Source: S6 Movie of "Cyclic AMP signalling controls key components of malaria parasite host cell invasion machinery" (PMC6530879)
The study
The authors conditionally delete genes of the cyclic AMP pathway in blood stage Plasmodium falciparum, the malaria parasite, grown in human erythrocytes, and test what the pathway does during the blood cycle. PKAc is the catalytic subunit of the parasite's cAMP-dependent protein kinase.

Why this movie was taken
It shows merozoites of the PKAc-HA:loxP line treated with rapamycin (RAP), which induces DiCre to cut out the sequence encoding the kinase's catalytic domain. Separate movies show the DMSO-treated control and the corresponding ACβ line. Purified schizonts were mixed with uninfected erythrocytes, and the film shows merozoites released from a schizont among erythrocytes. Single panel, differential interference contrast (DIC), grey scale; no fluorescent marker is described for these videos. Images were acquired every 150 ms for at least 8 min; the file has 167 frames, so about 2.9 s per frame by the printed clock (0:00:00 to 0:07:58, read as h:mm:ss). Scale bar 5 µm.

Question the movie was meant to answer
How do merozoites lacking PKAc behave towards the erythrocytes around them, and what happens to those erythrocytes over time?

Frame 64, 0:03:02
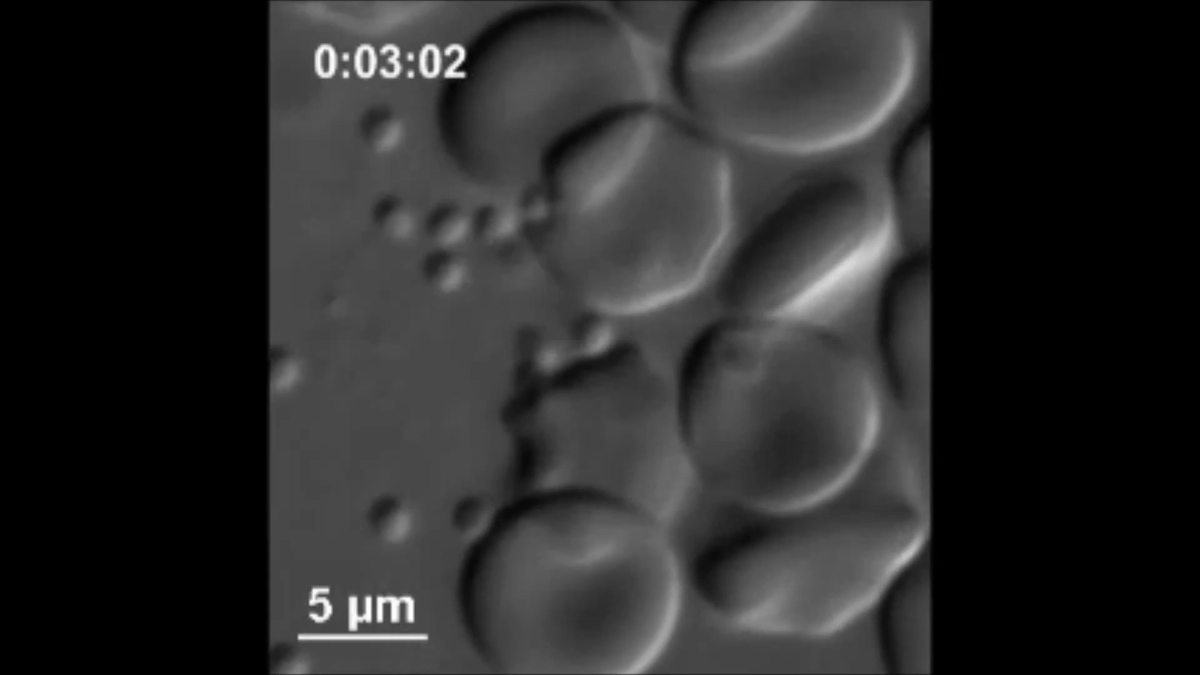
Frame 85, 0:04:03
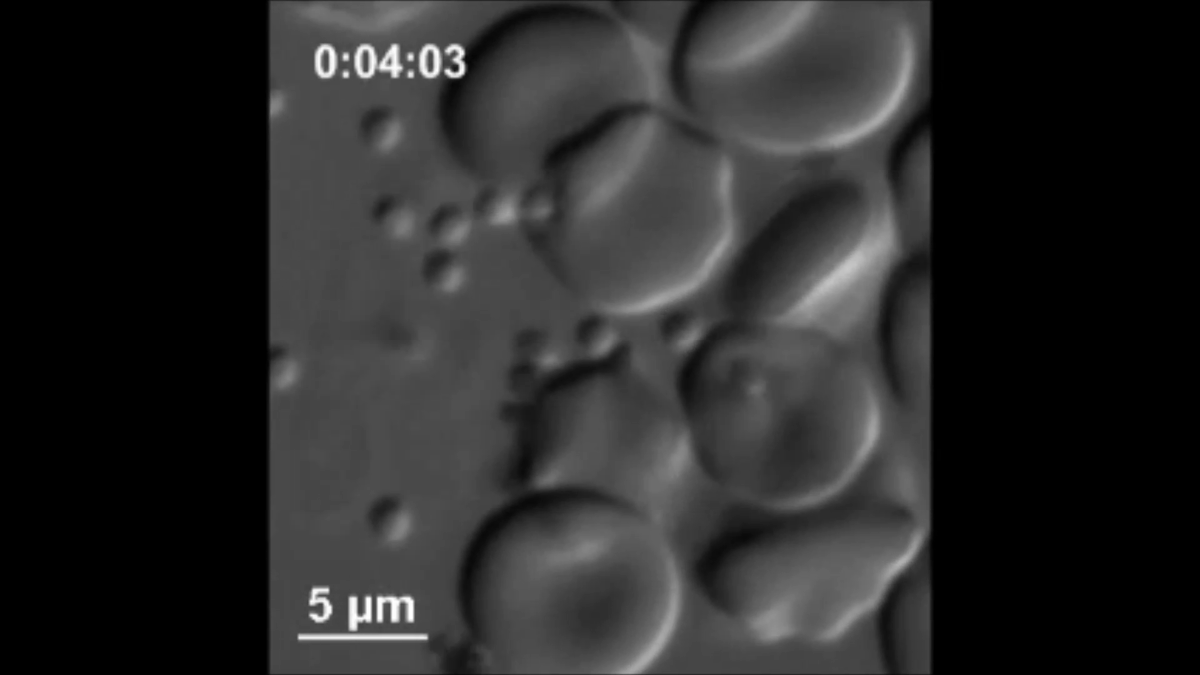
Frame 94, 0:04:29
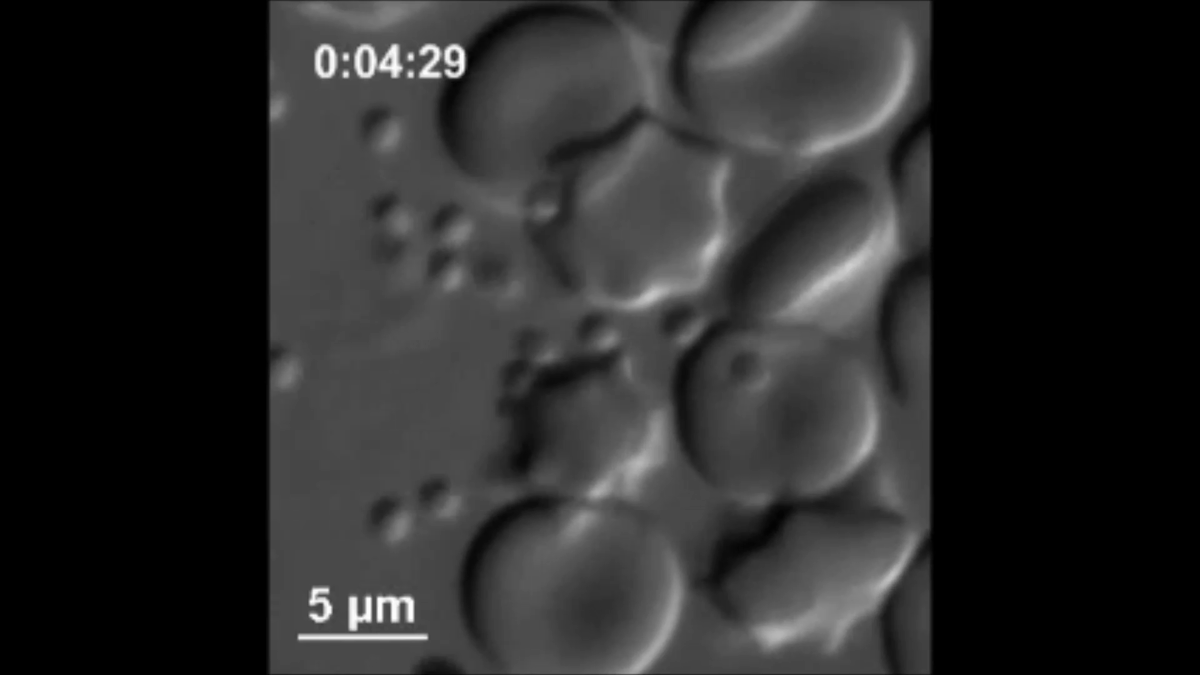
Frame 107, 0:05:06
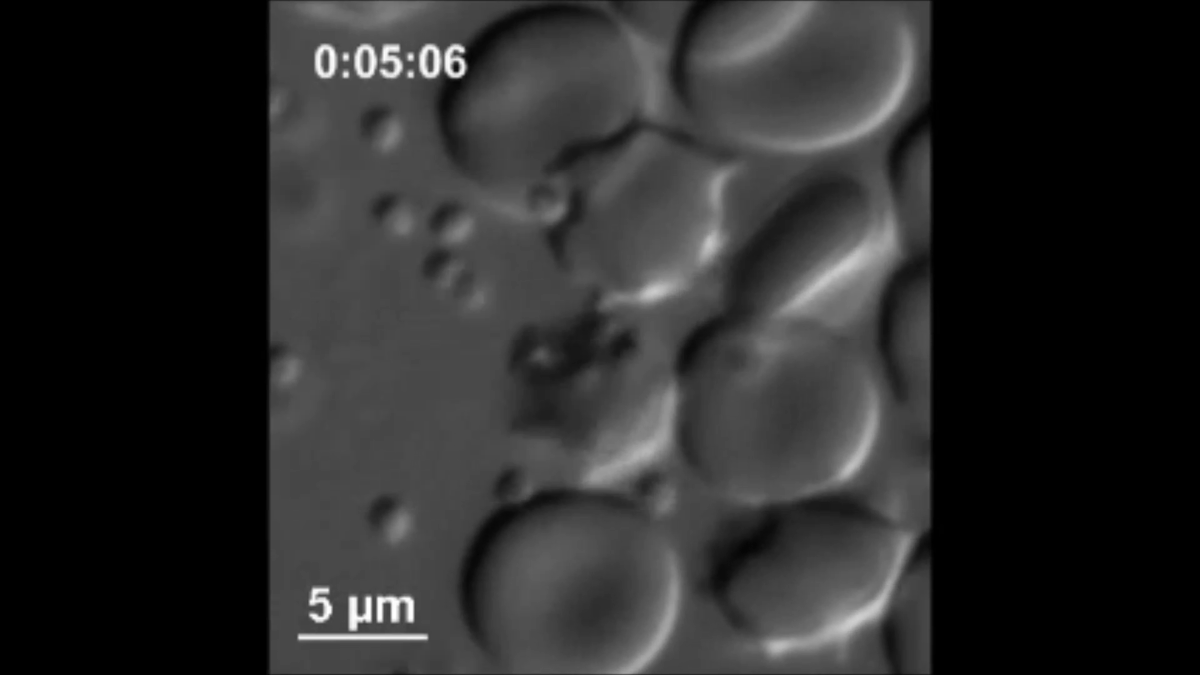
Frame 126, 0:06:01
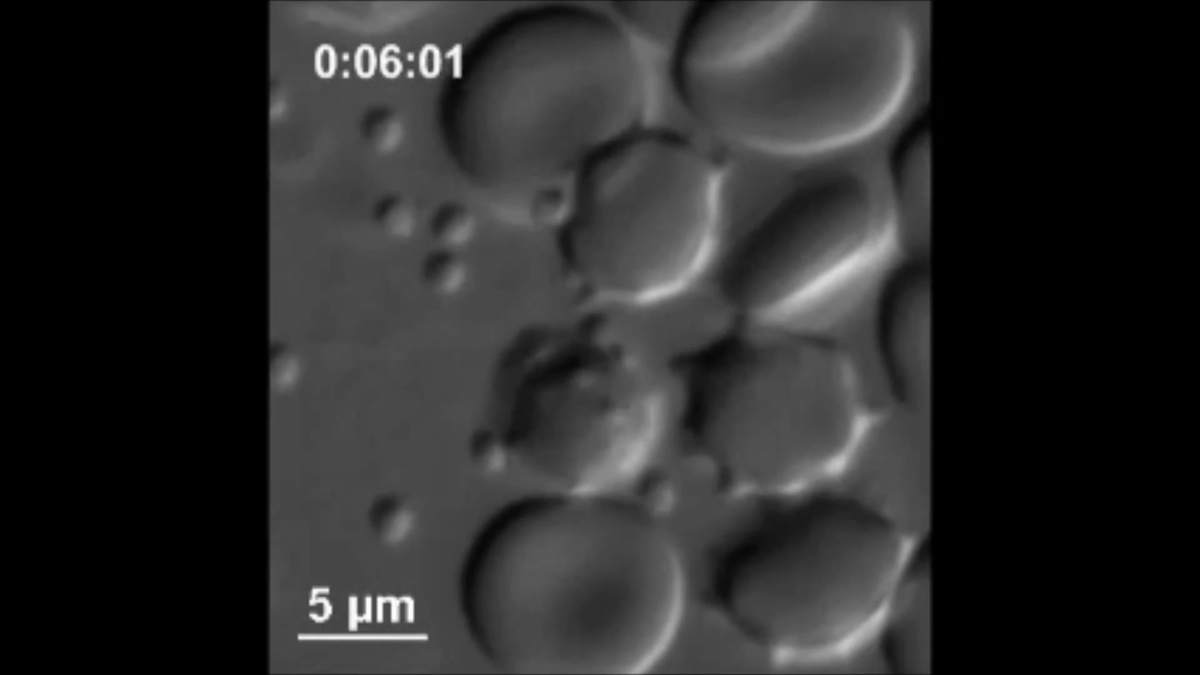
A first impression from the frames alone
The dimple is lost minutes before crenation while a merozoite-sized spot stays at one site. Seen: a surface irregularity appears at about 2:12, is ring-like at 3:10–3:24, fades, and returns at 4:03 with curved ridges beside it. It is still faintly there at 5:06. The dimple shading falls steadily while the outline stays round, and spicules come only after about 5:35. Inference: a merozoite held on one face may be inserting lipid or protein slowly, or changing host volume, so the disc flattens or swells first and crenates after a threshold. A stalled or completed entry, or an intracellular pit, is also possible.

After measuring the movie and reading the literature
Red cell loses its dimple before spiking
After a malaria parasite lacking a key kinase settles on a red blood cell, that cell's central dimple fades over about three minutes while its outline stays round, and only then does the cell shrink and grow spikes; untreated parasites produce the same order.

Malaria merozoites that touch a red cell often make it shrink and grow spikes, a change called echinocytosis. The source paper counts these events and finds them as frequent without PKAc, although entry is abolished. The question is what one red cell does before its spikes appear.

What cannot be settled comes first. These are single-plane films without a membrane, rhoptry or calcium marker, so the cause is untested, and in this movie only one of four crenating cells has a readable dimple.

Within that limit the observation holds. A merozoite-sized object appears on the upper left face at about 1:50, and folds or a ring remain there, on and off, until about 5:34. That it is one merozoite throughout is inferred. Measured away from the spot, the dimple shading averages -40.8 grey levels at first, weakens from about 2:21 and is -9.7 by about 5:10-5:25. The fall is slow until about 4:30 and roughly three times faster afterwards. The outline stays near 7.4 µm wide, with a small dip near 4:19, and contracts only as spikes form from about 5:35.

Some measurements count against a clean reading. The trough moved briefly before the spot was visible, as it did, less strongly, in neighbours. A less stable, integrated measure also rises in a control neighbour, though far less than in this cell. In the control movie the trough drifts by 5-7 levels in bystander cells, in the opposite direction.

Across movies, five of five readable crenating cells flatten before spiking (one here, three in S5, one in S3), though two are weak or confounded; none of seven dimpled cells that stayed smooth did so. S5 and S3 are untreated controls, so the order is not peculiar to the mutant. In S4 a cell kept its dimple under a ring-like spot for nearly three minutes and never crenated, so a resident spot is not enough.

The best account is the early stage of ordinary merozoite-induced echinocytosis. The fast phase follows the strongest folding at 4:03-4:22, which would suit a discharge then, but this is inference, as are slow insertion, volume change and a threshold. Tilt, or relief as a touching neighbour retracts at about 4:19, could explain part of it. Hidden entry is unlikely.

Light-sheet work already shows invaded cells leaving the biconcave shape during internalisation, and echinocytosis when entry is blocked (also 38). The source figures opened (Fig 5, S2, S3) do not show the dimple stage. What remains new is one dimple time course in a cell contacted by a PKAc-null merozoite.

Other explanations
Judged for the S6 cell as main cause; contributions may overlap.
1. Tilt or unloading as touching cells move (about 15%). For: shading changes shape at frames 60-80, the lower right cell retracts abruptly at frame 91, and loss is faster afterwards. Against: smooth loss in frames 95-114 with round outline leading directly to spikes. A z-stack would decide; untestable here.
2. Crenation from diffusible material of the burst schizont, without this merozoite (about 7%). For: several nearby cells crenate. Against: near lower left and upper cells do not.
3. Real entry by an unexcised parasite (about 5%). For: the spot fades, and the same order is seen in S5 cells with entry. Against: S5 entry shows a shrinking ring then a persistent bump; no internal body is resolved in S6; the paper counts zero entries in RAP lines.
4. Focus or lighting drift, or optical masking by a merozoite (about 3%). Against: flat neighbour troughs; the S4 cell with a spot from about 0:31 to 3:20 stays at -20 to -21, later -22 to -23. That cell also shows that a resident spot is not sufficient (1 cell, different genotype).

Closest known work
Nearest, opened: PMC8206130 (Geoghegan 2021). Same: invaded cells show a rise in reduced volume from internalisation, so the biconcave-to-echinocyte change begins 'much earlier than previously thought'; with R1 peptide or cytochalasin D, non-entering merozoites still induce echinocytosis, delayed and prolonged with cytochalasin D; RON3 moves onto the host membrane under R1. Differs: drug block, not PKAc loss; no dimple curve for a non-entered cell in the passages read. What is left as new: one dimple time course in a host cell contacted by a PKAc-null merozoite.
Opened in passages: PMC4344246 (Weiss 2015), echinocytosis with entry blocked, usual onset 20-60 s after entry, rhoptry lipid proposed as cause; no dimple measure in the passages read. PMC9712106, block upstream gives deformation without echinocytosis. Established knowledge, not checked in a paper here: loss of biconcavity is part of the discocyte-echinocyte sequence.

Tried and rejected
Integrated DIC thickness: unstable with overlapping cells, and it rises in the control neighbour too; reported as adverse, not used for volume. Rim-roughness index: confounded by the neighbouring cell at frames 89-97, so spicule onset is by eye. Spot tracking after frame 119 locks to the rim. Optical masking by the spot rejected using the S4 cell. S3 series first set aside as undecidable; on viewing one crenating cell has a faint dimple that flattens by frames 201-217, before corners at 229. Its trough was noisy: -12 to -13 at start, -6 at 91-151, -8.6 at 181, +1 at 211. S3 upper right cell excluded: trough fluctuates between about -41 and -24. S5 middle cell weak: -14.4 to -6.5 on contact, -7.9, -7.1, then -3.2 as crenation begins. S5 upper right: -21 to about -3 by frame 121, while merozoites deform it.

